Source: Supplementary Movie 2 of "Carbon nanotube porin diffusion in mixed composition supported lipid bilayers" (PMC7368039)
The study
The authors put carbon nanotube porins (CNTPs), short pieces of 1.5 nm wide carbon nanotube that insert into lipid bilayers as simplified models of membrane channels, into bilayers of two lipids, DOPC and DMPC, mixed at different ratios. They image them with high-speed atomic force microscopy (HS-AFM), track individual CNTPs, and also run molecular dynamics simulations.

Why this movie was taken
It is an example HS-AFM recording for one composition, 80:20 DOPC-DMPC (mass ratio), on mica in buffer at room temperature. There are no cells and no fluorescent label. It is a single panel; colour reports height, from dark (0 nm) to white (1.4 nm), as on the colour bar at right. The dark, grainy background is the bilayer surface; the paper identifies CNTPs as distinct raised bumps on it. Frame 300 x 300 nm, scale bar 100 nm, 2 frames per second, 100 s in total. No clock is printed. Mechanical drift was corrected in some movies; whether in this one is not stated.

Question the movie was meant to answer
How do individual CNTPs behave in the plane of the bilayer over time, in position and in appearance?

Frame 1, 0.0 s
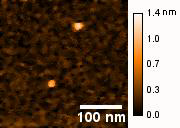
The system is a model membrane: a DOPC-DMPC bilayer on mica with a thin water film probably left beneath it, holding carbon nanotube porins (CNTPs), short hydrophobic tubes that stand in for channel proteins. The tube wall sits among the lipid tails while its rim reaches the water, so a CNTP should span the membrane and be held there by the hydrophobic effect, yet remain free to slide and tilt. DOPC's kinked unsaturated tails stay fluid at room temperature; DMPC alone melts near 24 °C, but at 20% it is probably dissolved in the fluid DOPC. The recording asks whether each porin diffuses, pauses or becomes trapped, through lipid collisions, drag from the mica or contact with other porins.

At the start, two well-separated CNTPs, about 150 nm apart, protrude from an otherwise continuous bilayer. One stands roughly 1.2 nm or more above it and looks broader and uneven, the other about 0.9 nm and compact. The difference could reflect tube length, tilt, motion during the scan, or more than one tube in the taller bump. Their widths of about 20 nm or more far exceed a 1.5 nm tube, mainly because the tip broadens them. The bilayer shows only few-ångström roughness and no obvious lipid domains; mobility cannot yet be judged.

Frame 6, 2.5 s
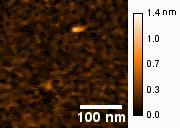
Both CNTPs remain in the bilayer and jiggle locally rather than roam. From frame to frame each shifts by a few nanometres, partly back and forth, ending about 8-10 nm from its start. Some of that net shift runs the same way for both, so drift may contribute. Lipids in a supported fluid bilayer typically diffuse at around 1 µm²/s and would travel micrometres in this time. These porins are therefore strongly hindered, probably because the tube's lower end drags on the mica or its thin water film.

Their protrusion also fluctuates. The taller porin reaches the 1.4 nm ceiling of the height display at 1.0-1.5 s, so its true peak may be higher, and then drops to roughly 1 nm; the shorter one dims, partly recovers, then falls to about 0.5-0.6 nm. Changing, elongated outlines fit a tube that tilts, bobs or moves while the tip crosses it. Both are low at 2.5 s, so a change in tip tracking could contribute, and the fainter bump is not evidence that its porin left.

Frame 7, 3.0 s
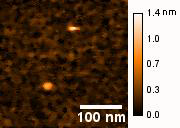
The two CNTPs now move independently: the taller one hops sideways by roughly 5-10 nm in half a second, while the shorter one stays within a nanometre or two of its place. Uniform drift would have carried both, so most of this step is probably the porin's own motion in the bilayer. Even so, it is tiny compared with free lipid diffusion, which fits a tube that is dragged or briefly held and then slips.

The shorter porin stands again at about 0.8-0.9 nm with a compact, round outline, confirming that it stayed in the membrane when it looked faint. It probably tilted or bobbed back up, or was being poorly tracked. The taller one also rises, to about 1.2-1.3 nm. Because both recover together, better tip tracking remains a plausible shared cause. The taller porin's thin, streak-like outline suggests it shifted or tilted while the tip crossed it, rather than a real change in tube shape.

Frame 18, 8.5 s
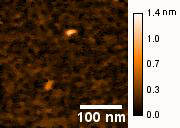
The two CNTPs behave differently in the same bilayer. The shorter porin wanders back and forth over roughly 12 nm but ends only about 3 nm from where it was at 3.0 s. At 4.0 s it appears as a faint slanted streak some 60 nm long, too long for one short tube lying flat, so it probably moved, or was nudged by the tip, while the tip crossed it. It is compact again by 4.5-5.0 s near its old site, then is drawn out along the scan lines and lower, near 0.7 nm, around 5.5-6.0 s, as expected if it again shifted or tilted during the scan. Its return each time suggests a temporary local constraint, perhaps drag or contact with the mica.

The taller porin stays within about 5 nm until 7.5 s, then shifts about 8 nm, partly toward its neighbour. The shorter one moves about 10 nm the opposite way between 7.0 and 8.0 s, although its outline is ragged then and its position less certain. Opposite moves rule out uniform drift as the full cause. Their spacing narrows from about 151 to 135 nm, probably by chance. At 4.0 s the taller porin stood near 1.4 nm while the other was smeared, so shared tip tracking now looks less adequate as a general explanation for dimming.

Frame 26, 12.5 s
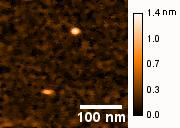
The shorter CNTP is creeping away from its neighbour in small steps, more like sticking and slipping than permanent anchoring. It shifts about 7-8 nm by 9.0 s, lingers within a few nanometres until 11.0 s, then shifts again by 12.0 s, ending some 15 nm from its 8.5 s site. It has left the patch where it lingered before, probably as contacts with the mica or drag eased.

The taller porin jitters locally until 11.0 s, then moves about 10 nm sideways by 12.0 s, with a faint tail toward its old site suggesting motion during the scan. Its different direction argues for independent movement, though drift may add to either path. The spacing widens to about 156 nm, so nothing suggests lasting attraction. At 12.5 s the taller porin is round, near 1.2-1.3 nm, while the shorter is elongated, near 1 nm, consistent with separate tilt or wobble.

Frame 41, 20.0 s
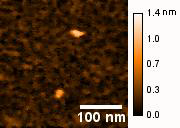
The shorter CNTP makes its largest excursion so far, a sustained sideways run of about 27 nm, or 20-25 nm relative to its neighbour, while the taller one wanders only within roughly 10 nm. It covers about 20 nm of this by 16.0 s, in half-second steps of mostly 3-9 nm, then slows. It also swings about 15 nm away from its neighbour between 17.5 and 18.5 s and comes most of the way back by 19.5 s. Uniform drift cannot explain such unequal paths. Its earlier creep away did not persist: spacing fluctuates between about 146 and 160 nm, as expected for random motion without attraction.

Taken as simple diffusion, this single excursion gives only tens of nm²/s, tens of thousands of times slower than a typical supported lipid. Intermittent contact of the tube's lower end with mica probably sets this pace. The run lies mainly along the scan lines, so tip pushing could help it along, although the neighbour under the same tip makes no such run.

The taller porin dips to about 1.1 nm at 14.0 s and recovers by 15.0 s, while the shorter mostly stays near 0.9-1.0 nm. This usual difference probably reflects tube length or insertion depth, with tilt or bobbing superimposed.

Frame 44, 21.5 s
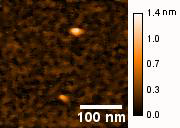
The shorter CNTP slips again after a brief pause, while its neighbour barely moves. It holds within about 2 nm until 20.5 s, jumps roughly 11 nm by 21.0 s, then adds 4-5 nm by 21.5 s, ending about 15 nm away. The taller porin shifts only about 5 nm, mostly in the opposite sense, so uniform drift cannot explain the jump. This hold-then-slip pattern supports intermittent friction, probably where the tube's lower end meets the mica, and the pace still corresponds to only tens of nm²/s. Spacing returns from about 147 to 159 nm, within its earlier range.

The shorter porin tilts or shifts while being scanned: its compact outline turns oblique, thins to a streak just after the slip, then becomes wedge-shaped, all near 0.8-0.9 nm. At 20.5 s it dips slightly as the taller one rises to about 1.4 nm; these opposite changes favour independent tilting or bobbing over shared tip tracking, although tip pushing remains possible.

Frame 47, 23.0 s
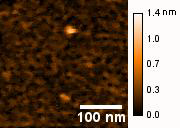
The roles reverse: the taller CNTP now slips while the shorter one is held. The taller porin shifts about 8 nm sideways by 22.0 s, then slows to a few more nanometres, ending roughly 12 nm from its 21.5 s site. The shorter porin stays within about 4 nm, so drift cannot account for the step. Hold-and-slip motion is therefore not peculiar to one tube, which fits intermittent contact of either porin's lower end with the mica, although tip pushing remains possible. Because the step runs mostly across the line between them, their spacing stays near 157 nm, giving no sign of attraction or repulsion.

The taller porin changes from oblique to round near 1.3 nm at 22.5 s, then becomes ragged and tapered near 1.1 nm, probably by tilting or wobbling during the scan. The shorter one also lowers, to about 0.7 nm at 23.0 s; because both dip together and the bilayer looks somewhat streaky along scan lines, poorer tip tracking may contribute.

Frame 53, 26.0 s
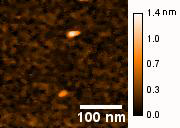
Both CNTPs stay loosely held for most of this interval, then step toward each other in the last half second. Until 25.5 s the shorter porin wobbles within about 5 nm, while the taller one settles a few nanometres nearer its neighbour, then creeps sideways by about 9 nm. By 26.0 s the shorter has moved roughly 8 nm inward and the taller about 6 nm, partly back along its sideways path. Spacing falls from about 154 to 142 nm, still above the 135 nm seen earlier. Opposite steps exclude uniform drift, although brief scan distortion could exaggerate the approach. Direct attraction is unlikely over such a distance; chance release of two mica-hindered tubes is probably enough.

The taller porin regains about 1.4 nm by 23.5 s, so its earlier dip was not lasting. It rounds while nearly stationary, then becomes oblique again at 26.0 s; the shorter broadens near 0.8 nm just before its step. Tilting or motion during the scan probably explains both.

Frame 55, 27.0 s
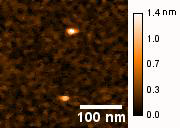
The two CNTPs reverse their recent approach, so it was a passing fluctuation rather than attraction. The shorter porin leads, slipping about 8 nm outward by 26.5 s and roughly another 5 nm, partly sideways, by 27.0 s; the taller one moves about 3 nm outward, then 5-6 nm more. Spacing widens from about 142 to 158-160 nm, back to the upper part of its usual range. The opposite directions again exclude uniform drift. The shorter porin's rapid return outward suggests that its inward step had not ended in firm contact with the mica, though tip pushing could also dislodge it.

The shorter porin also protrudes more, from about 0.8 to 1.0 nm, becoming flattened along the scan direction with an abrupt upper edge, as expected if it shifted or tilted between scan lines. The taller one regains a compact peak near 1.4 nm only at 27.0 s. Separate bobbing or tilting probably contributes, but improved tip tracking may explain part of their final joint rise.

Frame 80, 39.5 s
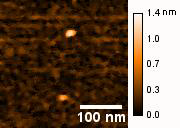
Both CNTPs stay loosely caged for 12.5 s, ending only about 4-6 nm from where they began. At the earlier excursion rate of tens of nm²/s, either would typically have travelled some 30 nm or more. Mobility therefore probably switches between slippery and held phases, most simply as contact between tube and mica weakens or tightens, although one interval could stay this local by chance.

The shorter porin rattles by a few nanometres, with one clear hop: it drifts some 8 nm outward by 33.5 s, snaps back 10-12 nm by 34.0 s, and stays near there. The taller one creeps roughly 10 nm by 35.5 s, pauses, and recovers about 5 nm by 39.5 s. Spacing ranges from about 148 to 161 nm, widest just before the hop and near 150 nm after it, still without lasting attraction.

Confinement in the plane does not stop tilting or bobbing: the shorter porin is oblique and ragged at 29.0 s, compact at 31.0 s and broad at 37.5 s, and at 33.0 s it stands as high as the taller, both near 1.15 nm, so their usual height difference is not fixed. The bilayer's bands at 39.5 s follow the scan lines, indicating tip-tracking noise rather than lipid domains.

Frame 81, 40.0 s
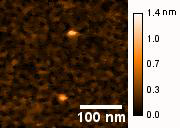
The two CNTPs remain loosely held. The shorter one stays within about 1 nm of its site, while the taller one shifts roughly 4 nm sideways, within the jitter it has shown throughout. Because only one moves, the shift is probably local rattling, or a change of outline that displaces its apparent centre, and it is too small to count as a release from the hindered phase. Spacing stays near 153 nm, again without sign of attraction.

The taller porin changes from a rounded bump near 1.2 nm to a narrower, tapered one near 1.1 nm, while the shorter becomes more angular and keeps its height of just under 1 nm. Slight tilting, or movement while the tip crossed them, probably explains both, so weak in-plane movement still leaves the tubes free to wobble. The bands across the bilayer largely vanish within half a second while both porins persist, supporting the earlier reading of tip-tracking noise rather than lipid domains.

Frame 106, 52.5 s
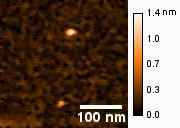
The shorter CNTP works outward in small slips separated by holds, while the taller one only rattles. The shorter stays near its site until 44.0 s apart from one outward flick of some 6-8 nm at 42.5 s, shifts about 7 nm, mostly away from its neighbour, by 46.0 s, stays within several nanometres until 51.0 s, then slips another 8 nm or so outward by 52.5 s. The taller porin wanders within about 9 nm and ends only some 3-5 nm from its start, so uniform drift cannot explain the gap. Spacing reaches about 169 nm, the widest so far, which further weakens any idea of attraction.

This net move of about 14 nm corresponds to only a few nm²/s, slower than the earlier excursion, so contact with the mica probably still brakes the tube between slips.

At 42.0 s the shorter porin flattens to roughly 0.7 nm while the taller stands near 1.3 nm. The taller then sinks for about three seconds, from near 1.1 nm at 48.0 s to about 0.9 nm at 49.5-50.0 s, when the two are level, and is back near 1.4 nm at 51.5 s. The shorter does not sink with it. Such separate, reversible changes favour individual tilting or bobbing, with motion during the scan perhaps contributing.

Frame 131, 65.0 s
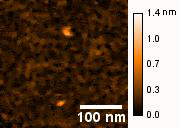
Both CNTPs are again loosely caged, rattling without getting far in 12.5 s. The shorter porin moves about 6 nm further out by 55.0 s and later comes back, ending within 1-2 nm of its start. The taller one moves about 8 nm toward its neighbour by 56.5 s, returns by 59.0 s, and ends some 9 nm away, mostly sideways. Some movement before 59.0 s is shared, so drift may contribute, but the sideways displacement is the taller porin's own. Spacing stays at about 160-174 nm, so the recent widening has persisted. Drag or intermittent contact with the mica probably still limits both tubes.

The two tubes stand level for much of 54.5-58.5 s, both near 1.0-1.15 nm, as the taller sits low and the shorter high; by 61.0 s the taller is near 1.2 nm and the shorter about 0.8 nm. Tilting or bobbing can thus erase their height difference for seconds at a time, making it a weak guide to tube length. The taller one's notched outline at 65.0 s probably reflects movement during the scan.

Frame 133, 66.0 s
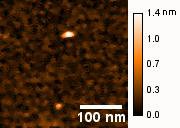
The two CNTPs rattle separately, with no shared direction. The taller porin moves about 8 nm by 65.5 s, mostly toward its neighbour, while the shorter one shifts only about 3 nm. The shorter then shifts about 7 nm outward and sideways as the taller moves about 8 nm sideways the other way. Spacing therefore dips from about 168 to 161 nm and recovers to 169 nm, with no sign of attraction. Over the full second both have gained about 6 nm in the same direction along the line between them, which drift could explain, but their sideways displacements of about 3 and 6 nm are opposite, so at least that part is their own movement, probably against drag or intermittent contact with mica.

The taller porin also rises alone, from about 1 nm to the top of the height scale at 1.4 nm, while the shorter stays near 0.9 nm and becomes rounder. The restored height difference fits reversible tilting or bobbing, although movement during the scan may stretch the taller outline.

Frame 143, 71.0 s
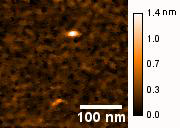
Both CNTPs leave their loose cages late in this interval, slipping in opposite sideways directions. The taller porin rattles within about 5 nm until 68.5 s, shifts roughly 10 nm by 69.5 s, then moves about 9 nm more between 70.0 and 71.0 s. The shorter one moves about 6 nm inward by 67.0 s and creeps only a few nanometres until 70.0 s, then jumps about 15 nm in the last second. Uniform drift cannot produce such opposing steps, so intermittent loosening of contact between tube and mica remains the likeliest cause. Spacing fluctuates from about 160 to 174 nm and ends near 165 nm, with no sign of attraction.

At 71.0 s the shorter porin appears as an oblique streak about 30 nm long, near 0.8 nm. It probably slid, perhaps nudged by the tip, while being scanned, although tilt may contribute. The taller porin turns oblique and lower at 67.5 s, is round near 1.2 nm at 70.0 s, and returns to about 1.4 nm, consistent with reversible wobbling.

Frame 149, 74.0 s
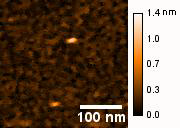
The taller CNTP holds for two seconds and then slips about 19 nm toward its neighbour, one of its largest moves so far. It rattles within about 5 nm until 73.0 s, then shifts roughly 11 nm by 73.5 s, while the shorter porin moves only 1-2 nm, so this first step is its own. In the next half second it adds about 8 nm as the shorter porin shifts about 6 nm the same way, so drift may contribute there. Spacing falls from about 170 to 155 nm, within its earlier range; chance release from contact with the mica explains this better than attraction.

The shorter porin stays elongated and oblique until 72.0 s while its centre barely moves, so tilt or fast wobble now explains its streak at 71.0 s better than a single slide does. It is blunter near 0.7-0.8 nm around 72.5-73.5 s, then compact near 0.9 nm. The taller porin alternates between round and oblique at about 1.2-1.3 nm, so it wobbles both when held and when slipping.

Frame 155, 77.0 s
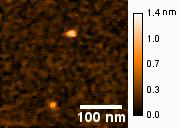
The taller CNTP slides back out, undoing most of its recent inward slip, so that approach was another passing fluctuation rather than attraction. In the first half second both porins shift about 5-6 nm much the same way, possibly drift. The taller one then moves about 9 nm outward by 75.0 s while the shorter moves only 3-4 nm, and it creeps several nanometres more to end about 16 nm away. The shorter porin rattles by 3-6 nm and ends only 4-5 nm off. Spacing widens from about 152 to 173 nm, about the widest so far. Such easy reversal suggests the tube was not firmly caught on the mica where it stopped.

The taller porin falls from about 1.25 to 1.05 nm as it slips at 75.0 s, with a faint arc on the side it came from, then recovers only to about 1.1-1.2 nm, so tilting or motion under the tip probably accompanied that step. The shorter one turns from oblique to round near 0.9 nm, consistent with separate wobbling.

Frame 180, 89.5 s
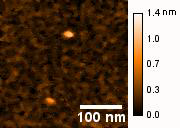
The shorter CNTP slowly works its way sideways and slightly back toward its neighbour while the taller one stays loosely held, so the recent wide spacing was another fluctuation. The shorter moves about 6 nm inward by 79.0 s, lingers, slips back several nanometres by 83.0 s, then shifts about 11 nm, mostly sideways, by 85.5 s, ending some 11 nm from its start. Between 86.5 and 89.0 s it also flickers back and forth by 8-12 nm every half second or second, mostly in and out, while faint and changing outline. Such reversals look more like a tube rocking, or caught differently by each scan, than a real slide. The taller porin wanders within about 10 nm. Spacing narrows from about 173 to 162 nm, and the net pace of a few nm²/s again suggests drag or intermittent contact with the mica.

Both porins stand higher at 81.0 s, so better tip tracking may contribute. Around 86.5-87.5 s, however, the shorter stays near 0.7 nm while the taller rises from about 0.9 to 1.3 nm. The shorter's slant also reverses between 83.0 and 87.5 s, consistent with a tilted tube reorienting, although movement during the scan could look similar.

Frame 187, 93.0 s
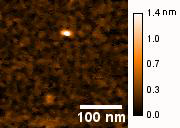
The shorter CNTP slips outward, is held, and then slides back in, while the taller one creeps only about 5 nm. The shorter shifts roughly 8 nm away from its neighbour by 90.0 s, stays within about 4 nm until 92.0 s, then returns some 15 nm in the last second. Spacing widens from about 162 to 175 nm, matching the widest seen, and falls back to about 160 nm. In the final step the two move toward each other, so uniform drift cannot be the cause. Another release from contact with the mica is likelier than attraction.

The tubes also wobble separately. The shorter porin shrinks to a small bump near 0.7 nm at 91.0 s while the taller stays near 1.3 nm. At 92.5 s the taller drops to about 0.8 nm with a notched outline as the shorter stands compact; half a second later it reaches 1.4 nm as the shorter dims. Such opposite changes favour individual tilting or bobbing over shared tip tracking, though motion under the tip may contribute.

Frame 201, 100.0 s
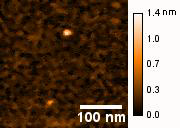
The shorter CNTP drops out of the height image for one scan and then returns. It fades to about 0.6 nm at 94.0 s, and at 95.0 s nothing at its site stands clear of the bilayer grain, while the taller porin still rises to about 1.2 nm. It reappears as a small bump near 0.6 nm at 95.5 s, within about 5-6 nm of where it was, and is back near 0.9 nm by 96.0 s. A tube that left the membrane would be unlikely to reappear there half a second later, so it probably tilted, sank or moved too fast under the tip to be traced. Because the taller one held its height, a general loss of tip tracking is a poor explanation, although both are low at 95.5 s.

In the plane the shorter porin moves about 7 nm outward by 94.0 s, comes back by 94.5 s, and is outward again from 95.5 s; its position is uncertain while faint. The taller rattles, with one 8 nm hop at 96.5 s, and ends about 2 nm from its start. Spacing ends near 168 nm.

Over 100 s neither porin is permanently lost from the bilayer or pairs with the other. Intermittent drag on the mica probably explains their slow, uneven wandering, although this height record cannot show that contact directly or exclude tip pushing.

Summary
A DOPC-DMPC bilayer holds two carbon nanotube porins (CNTPs). Their hydrophobic walls should be anchored among the lipid tails, leaving the tubes free to slide and tilt. Over 100 s one usually protrudes about 1.2 nm, sometimes reaching the 1.4 nm display ceiling, the other about 0.9 nm. Both last to the end, and their spacing fluctuates between about 134 and 177 nm without pairing.

The shorter porin makes the longest journeys: about 40 nm sideways between 12 and 22.5 s, then some 25-30 nm back between 70 and 86 s. In between it mostly stays local, creeping outward around 44-55 s. The taller slips about 19 nm toward its neighbour at 73-74 s and is back by 77 s. From start to end the taller moves about 30 nm and the shorter about 44 nm. Slow movement is partly shared before about 15 s, so drift may contribute, but half-second steps of the two are uncorrelated and their relative displacement of about 36 nm is not uniform drift. Protrusion fluctuates reversibly and almost independently, probably through tilting or bobbing, although scanning contributes. Friction with the mica is the likeliest brake, but was not seen directly.

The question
The movie answers this partly. Both CNTPs wander slowly and irregularly, typically 3 nm per half second and at most about 12 nm, with pauses and reversals. Roughly 2 nm of the jitter in each direction is position error or outline change. The changing separation vector between 0, 22.5, 39.5, 71.0 and 100.0 s shows the real motion, and steps such as those at 21.0 and 73.5 s are made mainly by one porin. In appearance they change between round, oblique and faint: the shorter is a streak at 4.0 and 71.0 s, is lost in the grain at 95.0 s and returns at 95.5-96.0 s. Two porins, possible drift and tip pushing prevent firm diffusion constants or mechanism.

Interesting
1. The shorter porin alternates between local phases and runs. Its contrast between quiet and mobile stretches is larger than most simulated random walks with one diffusion constant give; for the taller, and for their relative motion, it is borderline. This could mean intermittent contact between tube and mica. Confidence is low to moderate: its long runs lie mainly along the scan lines, so the tip may help. Many tracks, a polymer-cushioned bilayer, a rotated scan direction and different tip forces would separate friction, chance and pushing.

2. One porin usually stands higher, though the difference sometimes vanishes (33.0, 49.5-50.0 and much of 54.5-58.5 s). The average may reflect tube length or insertion depth, and the fluctuations tilt or bobbing; in simulations, tubes longer than the bilayer is thick tilt [PMC10880049]. The paper's supplement gives 2.9 nm for features in conventional AFM of a 70:30 bilayer, so these heights may not equal true protrusion. Length-sorted CNTPs and faster small-area scans would test it.

3. Relative motion over seconds corresponds to about 5 nm²/s for the pair's combined diffusion, very roughly 2 for the taller and 5 for the shorter. The apparent value at half a second is about three times larger, as localization error alone can produce, so this is not evidence of caging. Confidence is moderate for the order of magnitude. Mean-squared relative displacement across many pairs, corrected using immobile markers, would test it.

